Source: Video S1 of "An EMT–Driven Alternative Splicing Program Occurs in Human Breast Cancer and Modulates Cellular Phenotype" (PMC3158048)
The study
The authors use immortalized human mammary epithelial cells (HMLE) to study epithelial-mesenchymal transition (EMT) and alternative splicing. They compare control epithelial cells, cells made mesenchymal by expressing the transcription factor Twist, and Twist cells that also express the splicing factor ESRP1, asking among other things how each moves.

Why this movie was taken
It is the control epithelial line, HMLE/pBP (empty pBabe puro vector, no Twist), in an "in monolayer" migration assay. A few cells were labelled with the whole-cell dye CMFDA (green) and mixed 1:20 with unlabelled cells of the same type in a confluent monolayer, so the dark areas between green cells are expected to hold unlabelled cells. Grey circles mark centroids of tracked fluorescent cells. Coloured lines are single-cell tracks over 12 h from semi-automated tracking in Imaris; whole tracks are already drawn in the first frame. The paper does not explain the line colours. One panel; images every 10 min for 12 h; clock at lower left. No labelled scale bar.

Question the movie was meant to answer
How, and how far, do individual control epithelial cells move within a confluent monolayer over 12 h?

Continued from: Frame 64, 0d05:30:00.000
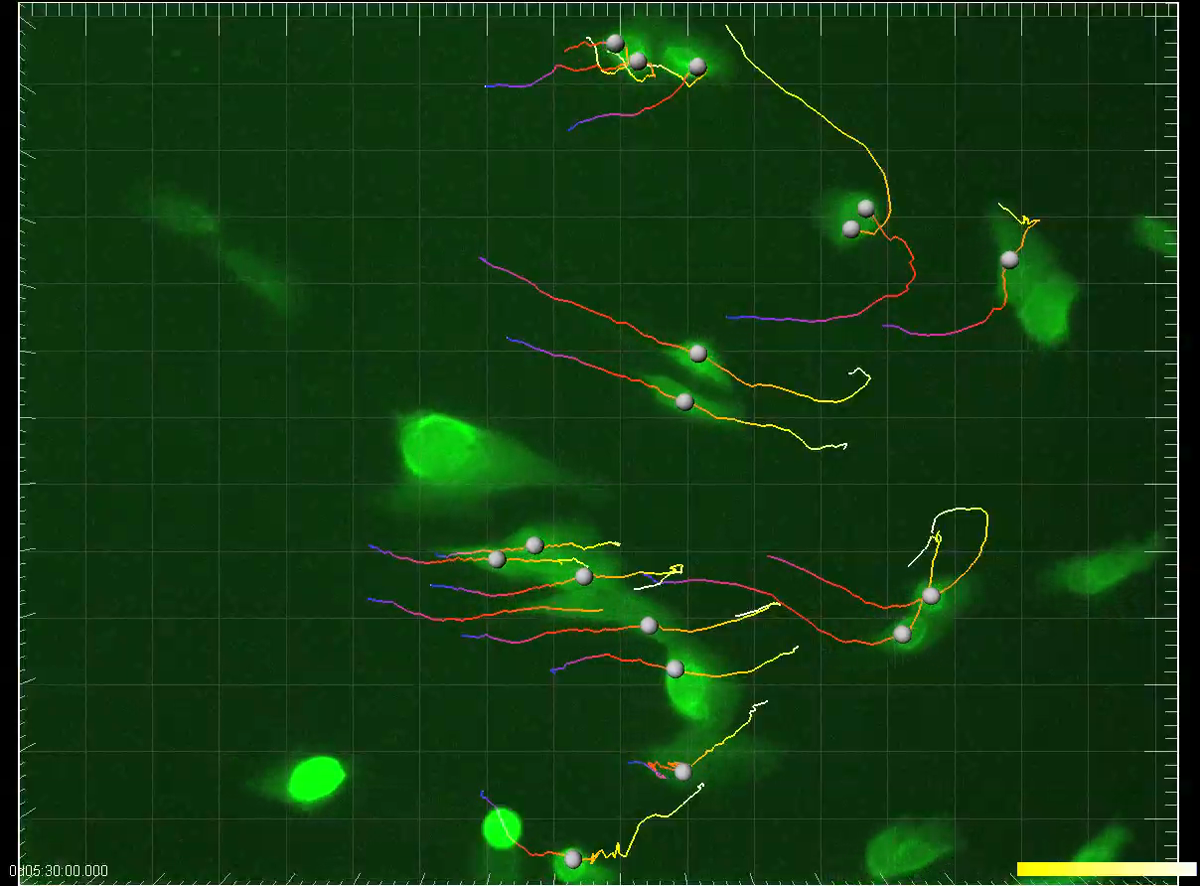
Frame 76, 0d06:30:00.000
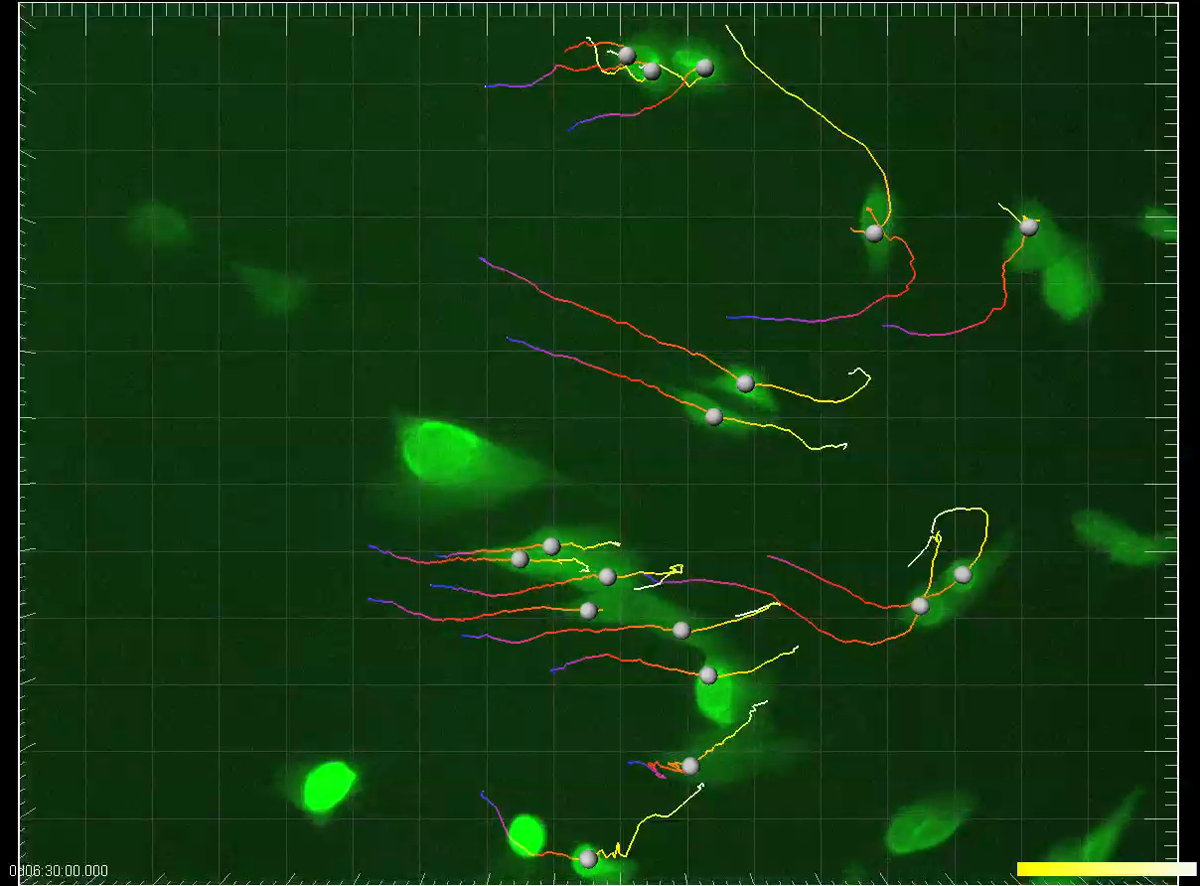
The monolayer still flows, but neighbours keep exchanging places. The upper parallel mover pulls clear of its slower partner, and the lower cluster members again outpace the upper ones. The two lead cells climb together, the front one narrowing into a long process, while the spindle at the right edge swings its long axis and climbs too, perhaps following the same local flow. The faint cell below the cluster keeps advancing: its tracked point jumps back once, but both its front and its rear move forward, so that jump is a tracking error rather than a new stall.

In the faint pair, the rear cell moves against the flow and the front one with it, opening a dark gap probably filled by unlabelled cells.

The lone spindle cell loses one of its two centroids, remains one body, re-elongates and moves forward again, so division is unlikely. The cluster's missing centroid returns, confirming a tracking gap.

The exceptionally large cell withdraws its tapered front while its rear stays anchored. The freed bright cell stops advancing after an early step and jitters in place, favouring loose attachment over directed crawling.

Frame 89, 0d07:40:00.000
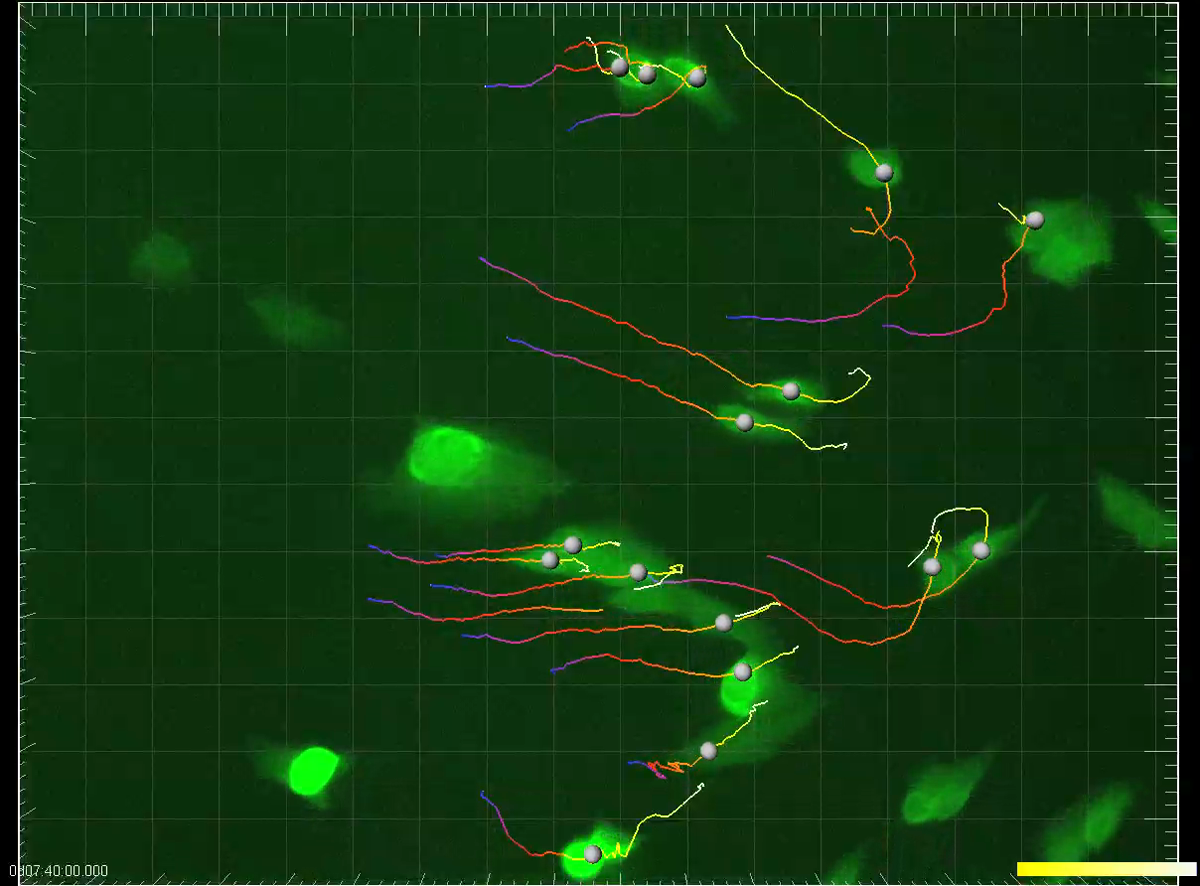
The monolayer's flow breaks further into local streams. The cluster and the parallel movers still go forward, while the lead cells, the lone spindle cell and the cells near the lower-right border climb. The top pair stalls and slips slightly back, and its front cell sends a dim process out on the side that used to lead, either a protrusion or a part left attached as the body retreats. Persistent local direction probably comes from mechanical coupling through the unlabelled cells, but direction alone cannot show that.

The faint cell below the cluster keeps advancing, now angled upward, and presses along the cluster's lower front. One cluster track ends although dyed cytoplasm remains, so tracking failed rather than the cell.

The lone spindle cell rounds into a compact body while climbing. The two bodies of its neighbouring pair merge into one broad outline, probably by overlapping or drawing together.

The freed bright cell vanishes within ten minutes; a similar rounded cell shows at the lower border by 7 h and lies against a tracked cell by 7 h 30. If it is the same cell, such a jump fits loose attachment. Its former partner drifts backward, with thin, dim extensions suggesting spreading.

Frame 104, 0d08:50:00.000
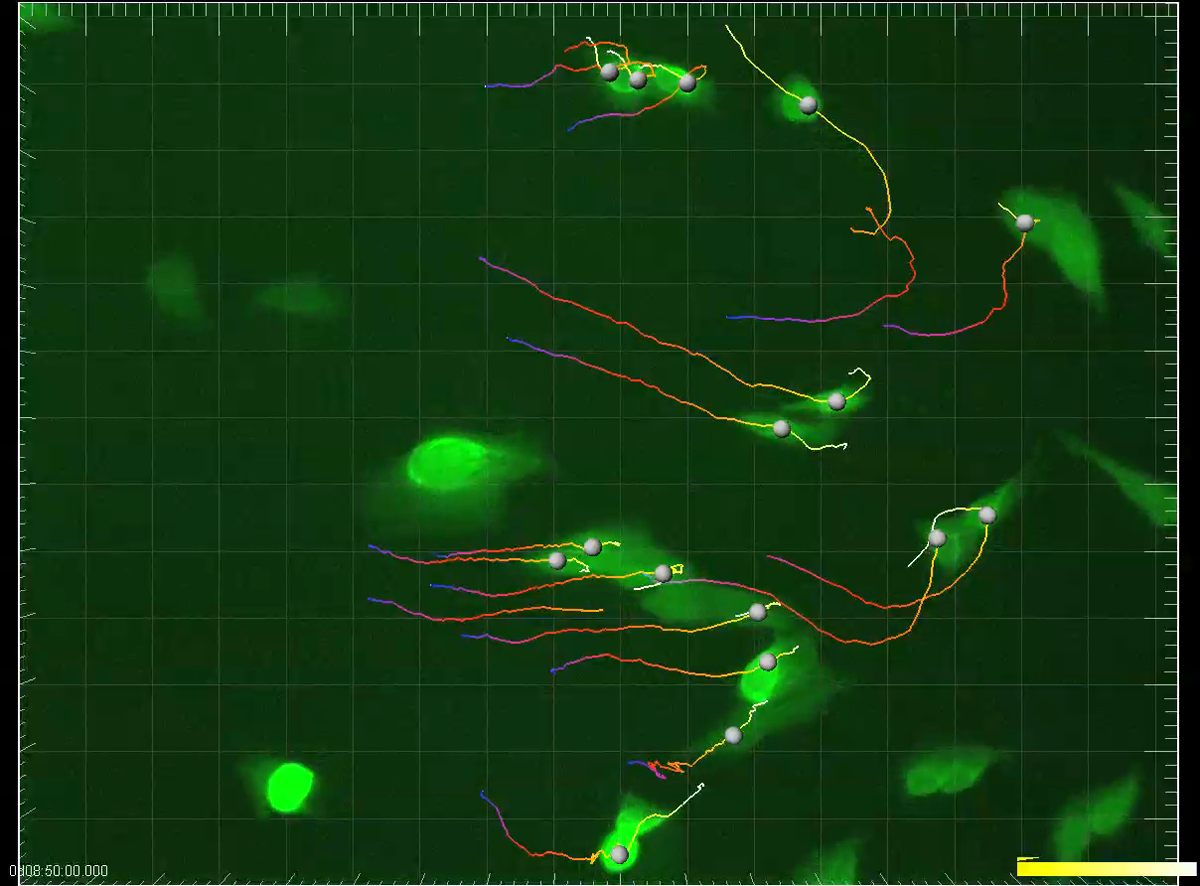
The monolayer now shears in a curved pattern: the middle cells still go forward, the lead cells climb, and the upper cells move backward, the top pair slowly and the lone spindle cell, still compact, fastest of all. The left-hand bright cell also keeps drifting backward. This resembles part of a swirl; in other confluent epithelia, cells that each crawl in their own direction produce swirl-like motion because the sheet couples them elastically (PMC7075903), but too few cells are labelled to confirm one here.

The cluster stretches because its front members cover three to five times the distance of its rearmost tracked cell. The once-stalled faint cell now keeps pace with them, as if drawn into the local stream.

The lone spindle cell's former neighbours narrow from a broad outline into a crescent while barely advancing, so shape change need not mean migration. The exceptionally large cell likewise stays put, its front tapering as a dim area spreads beneath its rear.

At the lower border, the rounded bright cell and its flatter partner form an hourglass and travel together, suggesting attachment. The tracked point now lies on the rounded body, so this path may mix two cells.

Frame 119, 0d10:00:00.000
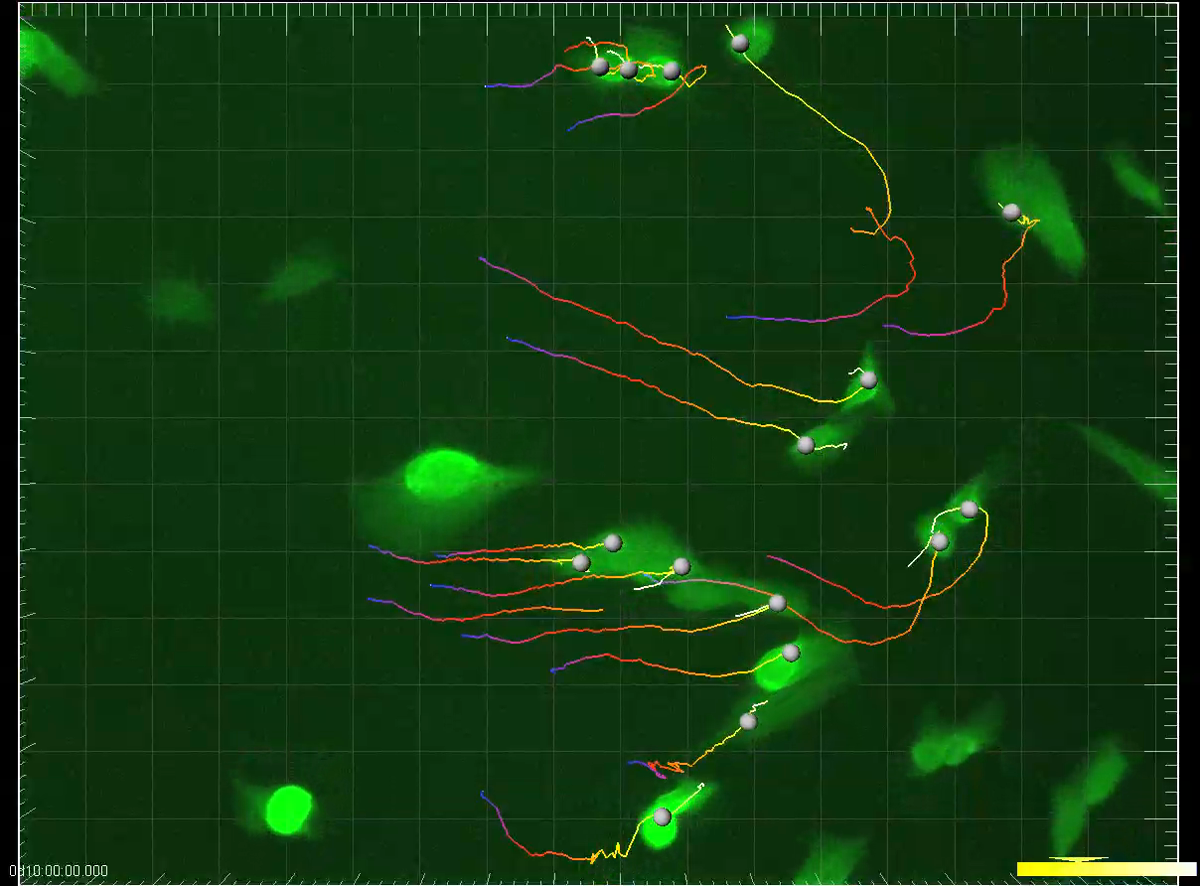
The monolayer's flow now looks more like a swirl: labelled cells near the lower-right border climb, the lone spindle cell still races backward along the top, an upper-left cell comes down into view, and the left-hand bright rounded cell also shifts downward. Sparse labelling still leaves the circulation between them unproven.

The cluster, stretched earlier, now moves almost as a unit, its tracked members and the faint cell covering similar distances. Ahead of it, the lead cells stop climbing; the front one turns slowly back while the rear one rises slightly, then returns. Falling local tension or crowding could cause this, but neither is measured.

The parallel movers part: the upper turns upward and becomes taller, while the lower slants downward, so even close neighbours can separate. At the lower border the hourglass pair moves more than twice as far as the cluster without separating, which strengthens the case for attachment. The crescent broadens with little net movement, and the exceptionally large cell keeps its taper without advancing.

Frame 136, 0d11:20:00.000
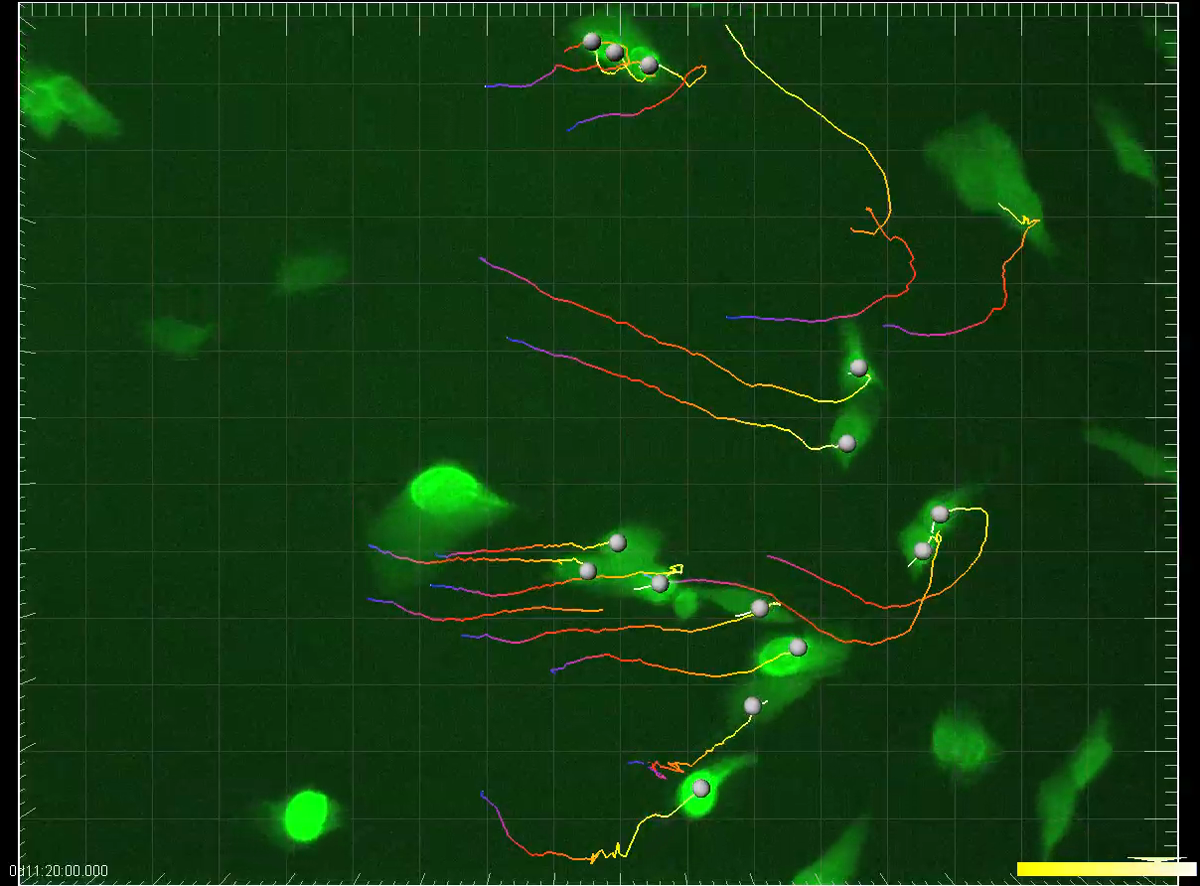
One cell in the cluster probably divides, the strongest division candidate so far. The dim, elongated cell between the front members, apparently the lower member whose track lapsed earlier, rounds into a compact ball by 10 h 30, holds that shape for about 40 minutes, and at 11 h 20 is replaced by a smaller rounded body with another beside it, next to a tracked centroid. That timing fits mitotic rounding and cytokinesis, but chromosomes are unlabelled, so fragmentation or overlap remains possible.

Meanwhile the monolayer's forward flow falters and its shared direction is almost lost. The front of the cluster reverses after a slight advance, the lead cells retreat together, and the rear cluster members barely move, so local crowding or recoil probably now opposes migration. The upper parallel mover turns back as well, while the lower one still advances and ends directly below it, so their separation was temporary.

The lone spindle cell leaves the field, while the crescent spreads broadly backward and its track ends although the cell remains. The hourglass pair keeps climbing, and the exceptionally large cell shortens its taper without advancing.

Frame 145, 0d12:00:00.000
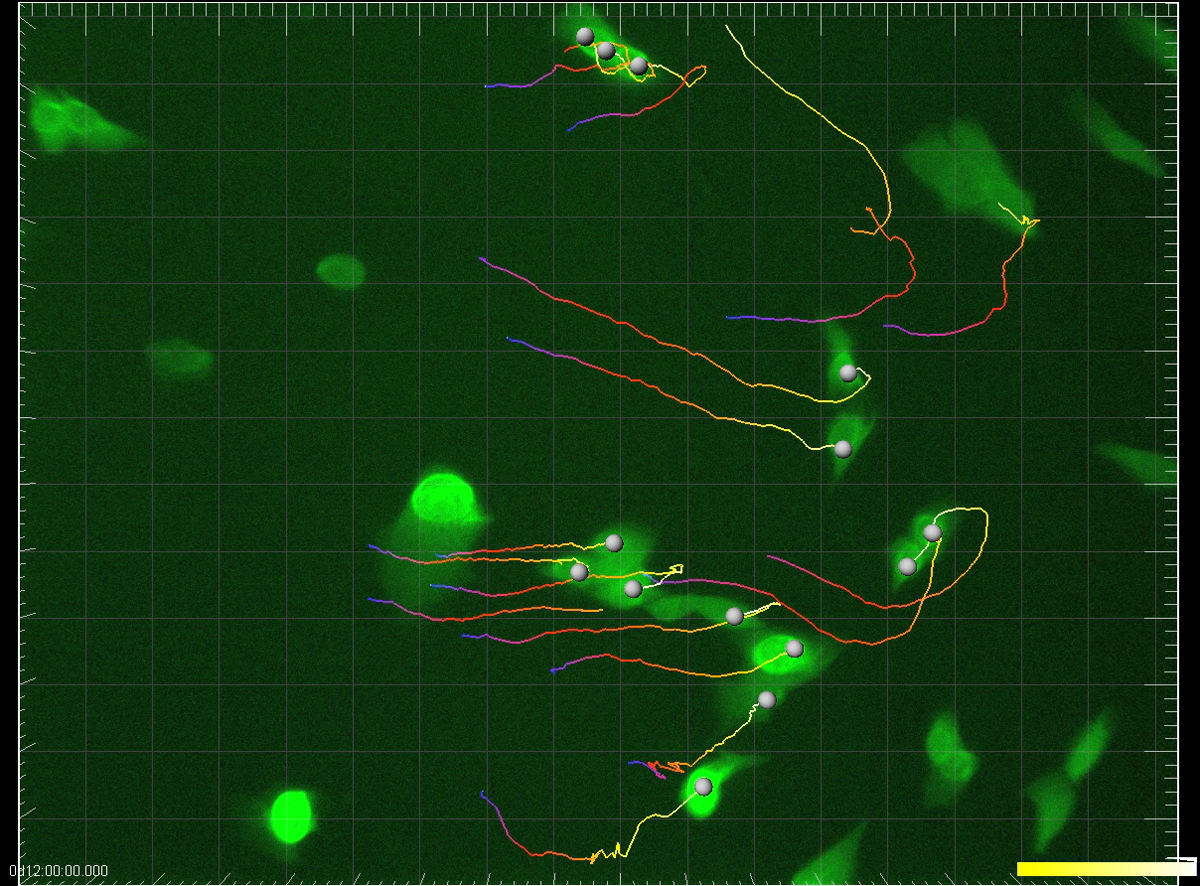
The monolayer's forward flow now largely reverses. The lead cells and two of the cluster's front members drift clearly backward, the upper parallel mover less so, and the lower one stops and slips only slightly back. The cluster's frontmost cell and its rear members barely move, so the cells between them bunch toward the rear. An upper-left cell still advances by about half its length, so stage drift cannot explain this, and crowding or elastic recoil is a plausible cause. With backward motion reaching the middle, a stable swirl looks less likely than shifting local streams.

The probable daughter cell flattens from a ball into an elongated body continuous with its neighbour, consistent with respreading after division, though still unproven. The faint cell edges forward after a brief tracking gap, and the hourglass pair stalls. The exceptionally large cell retracts its taper into a dome without advancing. The dim upper-left cell becomes compact and oval as it advances, from contraction or perhaps early mitotic rounding.

Over 12 h, these control cells therefore travel up to several cell lengths, often alongside neighbours, but their speed and direction change and some paths double back. Epithelial identity here does not mean immobility.

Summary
Control mammary epithelial cells behave as a mobile, crowded sheet, in which each cell's own traction probably combines with the pull and push of its neighbours. For about 6.5 h nearly all tracked cells advance the same way at unequal speeds, and even distant cells stay largely aligned. Within this flow, from about 3 h, upper cells and then the lead cells turn upward, while the central cluster continues forward and shears internally. After 6.5 h only near neighbours stay aligned: by 8 h 50 the middle still advances as upper cells move backward, which resembled a swirl. Reversal then spreads cell by cell, from the lead cells (front one by about 9 h) to the cluster's front and the upper parallel mover (about 10 h), favouring changing local streams over one stable circulation. Mean speed falls by about half between 2–4.5 h and the last 2 h. Cells repeatedly elongate, round and spread. A very bright pair separates near 5 h, and one cluster cell probably divides, rounding at 10 h 30 and splitting at 11 h 20. Junctions, forces and unlabelled neighbours are not visible, so mechanical coupling is inferred.

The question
Partly answered. Individual control cells move substantially, often alongside neighbours, with changing speed and direction. The lone spindle cell has the longest path, about eight of its starting lengths in 10 h before it leaves, if its two joined tracks are one cell, as its continuous body suggests. The parallel movers end farthest from their start, roughly three to five cell lengths. Cluster cells end about two to three lengths forward, the top pair between one and two, and the large cell less than one. Lead cells travel about twice their net displacement because they loop back. In the companion movie of Twist cells on the same display grid, most fully tracked cells end closer to their start, after winding paths; the control's reach therefore owes much to persistent, shared direction. That is one movie each, and equal magnification is assumed. Comparing 0 h, 2 h 10 and 5 h 30 shows shared advance and divergence; 8 h 50 and 12 h show turning and reversal. Without a scale bar, absolute distances cannot be read. Track gaps, possible identity mixing and sparse labelling also limit the answer, and some drift could be hidden in the shared flow, although one tracked cell stayed nearly still from 1 h 30 to 4 h 30 while others advanced.

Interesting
First, cells that advanced for hours turn back, not all at once but in sequence between about 9 h and 11 h 20, starting with the lead cells. Crowding ahead or elastic recoil passed from cell to cell could do this. I am fairly sure of the staggered reversal, but not its cause. Traction-force imaging with fully labelled nuclei, with and without E-cadherin blockade or myosin inhibition, would test this.

Second, the exceptionally large cell hardly migrates while becoming a bright dome above a dim, flat skirt. It could be polyploid, senescent-like, overlying another cell, or even engulfing one; the round internal outline at 2 h 10 does not decide. The form is clear, the interpretation weak. Confocal stacks with nuclear and membrane markers, plus a senescence marker, would help.

Third, the very bright cells remain rounded and separate abruptly near 5 h, one jumping nearly three of its diameters in ten minutes, and one may later join a flatter tracked cell. Weak adhesion seems moderately likely; the identity of the later cell is uncertain. Gentle washing, vinculin imaging and a viability dye would separate weak adhesion from cell stress, and unique labels would confirm identity.

